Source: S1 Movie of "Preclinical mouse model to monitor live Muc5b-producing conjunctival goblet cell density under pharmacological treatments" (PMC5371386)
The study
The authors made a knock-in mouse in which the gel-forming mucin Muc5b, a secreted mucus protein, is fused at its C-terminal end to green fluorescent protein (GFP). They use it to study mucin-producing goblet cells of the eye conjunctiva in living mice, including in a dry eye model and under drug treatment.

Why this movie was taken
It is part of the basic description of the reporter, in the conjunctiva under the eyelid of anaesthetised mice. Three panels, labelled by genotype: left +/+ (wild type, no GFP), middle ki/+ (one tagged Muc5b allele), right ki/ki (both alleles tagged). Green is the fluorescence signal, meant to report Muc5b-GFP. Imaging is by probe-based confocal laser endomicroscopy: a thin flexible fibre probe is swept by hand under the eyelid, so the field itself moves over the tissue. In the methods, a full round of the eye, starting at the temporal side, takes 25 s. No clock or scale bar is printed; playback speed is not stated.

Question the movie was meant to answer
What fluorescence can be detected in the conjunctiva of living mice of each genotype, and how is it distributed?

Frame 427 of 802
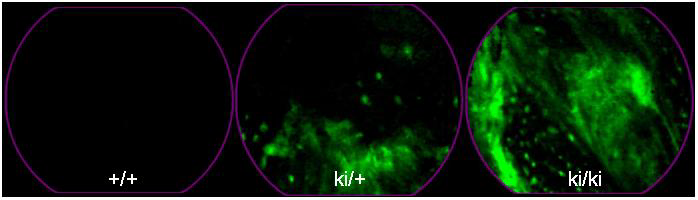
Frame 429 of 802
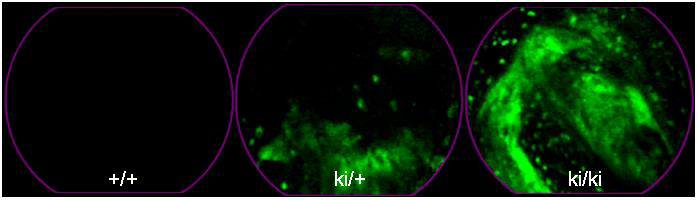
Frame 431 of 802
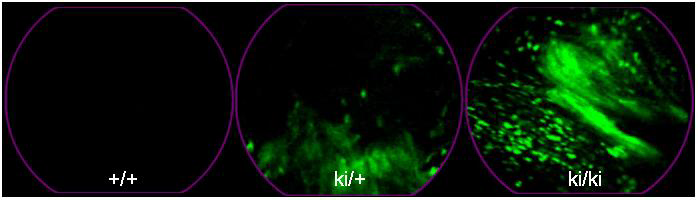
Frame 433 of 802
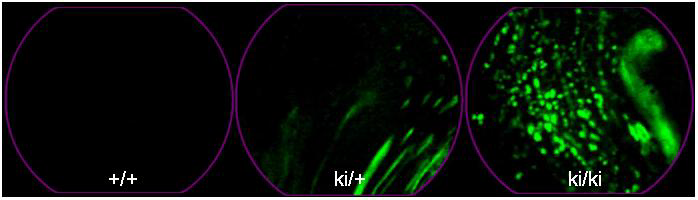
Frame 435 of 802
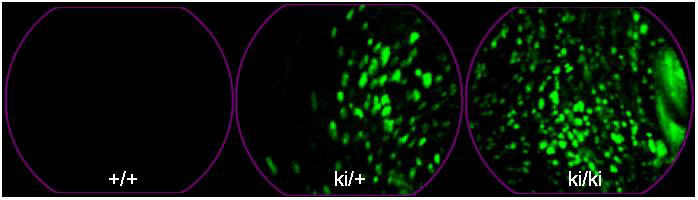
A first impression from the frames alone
A smooth Muc5b-GFP band reaches about the same displayed brightness as stored mucin and moves with the epithelium. Seen: the band looks about as bright as the neighbouring goblet cells, close to the display maximum. It is smooth and faintly striated, bends into a hook (433) and shifts with nearby cells. Known: mucin swells and dilutes strongly on hydration, so secreted gel should be much dimmer than granules. Blinking also gathers conjunctival mucus into threads. Inference: this may be a concentrated, poorly hydrated mucus thread anchored beside a goblet-cell-rich area. GFP regaining brightness on leaving acidic granules could also help. A fold packed with goblet cells is the main rival.

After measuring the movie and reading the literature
Bright smooth band beside goblet cells
In one living mouse whose Muc5b mucin is tagged green, a smooth band about 40 micrometres wide passes beside goblet cells and looks brighter than the typical cell but dimmer than a packed cluster next to it; it is probably gathered mucus, though no test here could separate that from a fold full of goblet cells.

Goblet cells store mucin packed in granules; released mucin takes up water and spreads as gel. The first reader saw a smooth green band in the ki/ki conjunctiva that looked as bright as stored mucin, and suggested poorly hydrated mucus.

What the claim needs most, a cell label, a rinse and unsaturated data, is not available. The tests I could run did not separate mucus from a fold packed with goblet cells, so the identity is an inference.

The band is real: one structure in six decoded frames, 427 to 437, gone when the panel goes dark at 439. It is 14-18 pixels wide, roughly 35-45 µm if S2's scale applies. Its median brightness exceeds the median goblet cell in 6 of 6 frames, and its brightest parts exceed the five brightest cells in 3 of 6, or 5 of 6 with a larger disk. But the compact cell cluster beside it is brighter in 2 of 2 frames, 230 against 161 and 221 against 177-190, and is partly clipped. With unknown gain, and an extended layer likely to fill the optical section better than single cells, brightness does not measure hydration.

Motion with the epithelium is not established. Two of five frame pairs allow a cell fit, with errors of about 10 to 30 pixels; a same-bandwidth tracker matched band and cells reliably in none of the five. Cells at 431 are stretched by motion.

I still favour secreted mucus, about 60%. The band is unresolved over hundreds of micrometres, its outline changes, and extended signal appears in both tagged panels. Ordinary cell fields blurred to the same smoothness would be about half as bright or less. Two of my own arguments failed. A packed cluster is as smooth as the band, which raises the fold rival to 25%; folds lined by GFP cells exist in the histology. And mucus riding on the probe was supported in only 1 of 8 trackable pairs, before the event. The black +/+ panel cannot prove contact with similar tissue.

The paper describes spots, hairs and possible debris; Figures 3 to 6 and Table 1 show no band. The nearest paper, by the same group with the same mouse and method, reports long Muc5b-GFP threads in trachea, nose and cervix. Only the conjunctival site would be new, in one unproven example. If extended patches were not excluded they could enter spot-intensity measures such as Fig 5f (inference).

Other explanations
1. Fold or ridge packed with goblet cells (about 25%, raised from 15%). For: a compact cluster shows CV 0.11-0.15 and even higher brightness; histology shows folds lined by GFP+ cells; motion at 433-437 roughly follows the cells. Against: it would have to be packed without gaps over hundreds of µm; an edge in S2 frame 15 shows resolved spots.
2. Motion or scan distortion of a smaller patch (about 10%). For: stretched cells at 431, poor tracking. Against: smooth band beside compact cells at 433 and 435.
3. Autofluorescent hair or cellulose debris (about 5%). For: reported by the paper. Against: width and curvature; not in +/+, a weak control.
These concern identity. Separately, poor hydration is not shown under any of them: clipping, unknown gain and optical-section filling suffice for the brightness.

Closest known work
Nearest: PMC5353722 (opened by keyword passages): same Muc5b-GFP mouse and pCLE; long intermingled threads in trachea, threads or spots in cervix and nose, thick fluorescent mucus in the vagina in pregnancy. Same: secreted Muc5b-GFP seen live as extended structures. Left as new: only the site (conjunctiva), as a single unproven example, and the rough brightness comparison with cells.
PMC8620232 (opened by passages): pig airway bundles about 25 µm thick and goblet-cell threads under 2 µm that gather into assemblies; airway, stained explants.
PMC10023771 (opened by passages): mouse conjunctival mucus encapsulating pollen; allergen challenge, immunostaining of retrieved aggregates.
PMC5596833 (search opening only): MUC5B bundles with MUC5AC coat. PMC6820527 and PMC10755591 (search openings only): live conjunctival goblet-cell imaging with moxifloxacin.

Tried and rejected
Small-tile matching: inconsistent, not used. Diffuse against cell correlation at 411-417 (0.89-0.96 against 0.14-0.25): rejected as proof of probe-carried mucus, because the diffuse image is low-pass (its second-best shift also scores 0.84-0.90) and the best cell shift was itself near zero; the fair test gave 1 of 8. Slip of 13 px at 435-437: mostly explained by a non-uniform cell field. Cell peaks without size matching: replaced by a check. Counting spots inside the band after adding synthetic cells: failed its positive control (at 427, 30 spots without, 31 and 37 with 66 added), so absence of cells by that count means nothing. Smoothness as evidence against a packed fold: rejected by the cluster's own CV. Searches 22, 23, 27 and 28 gave no closer match; ten-search coverage is weak evidence of absence.

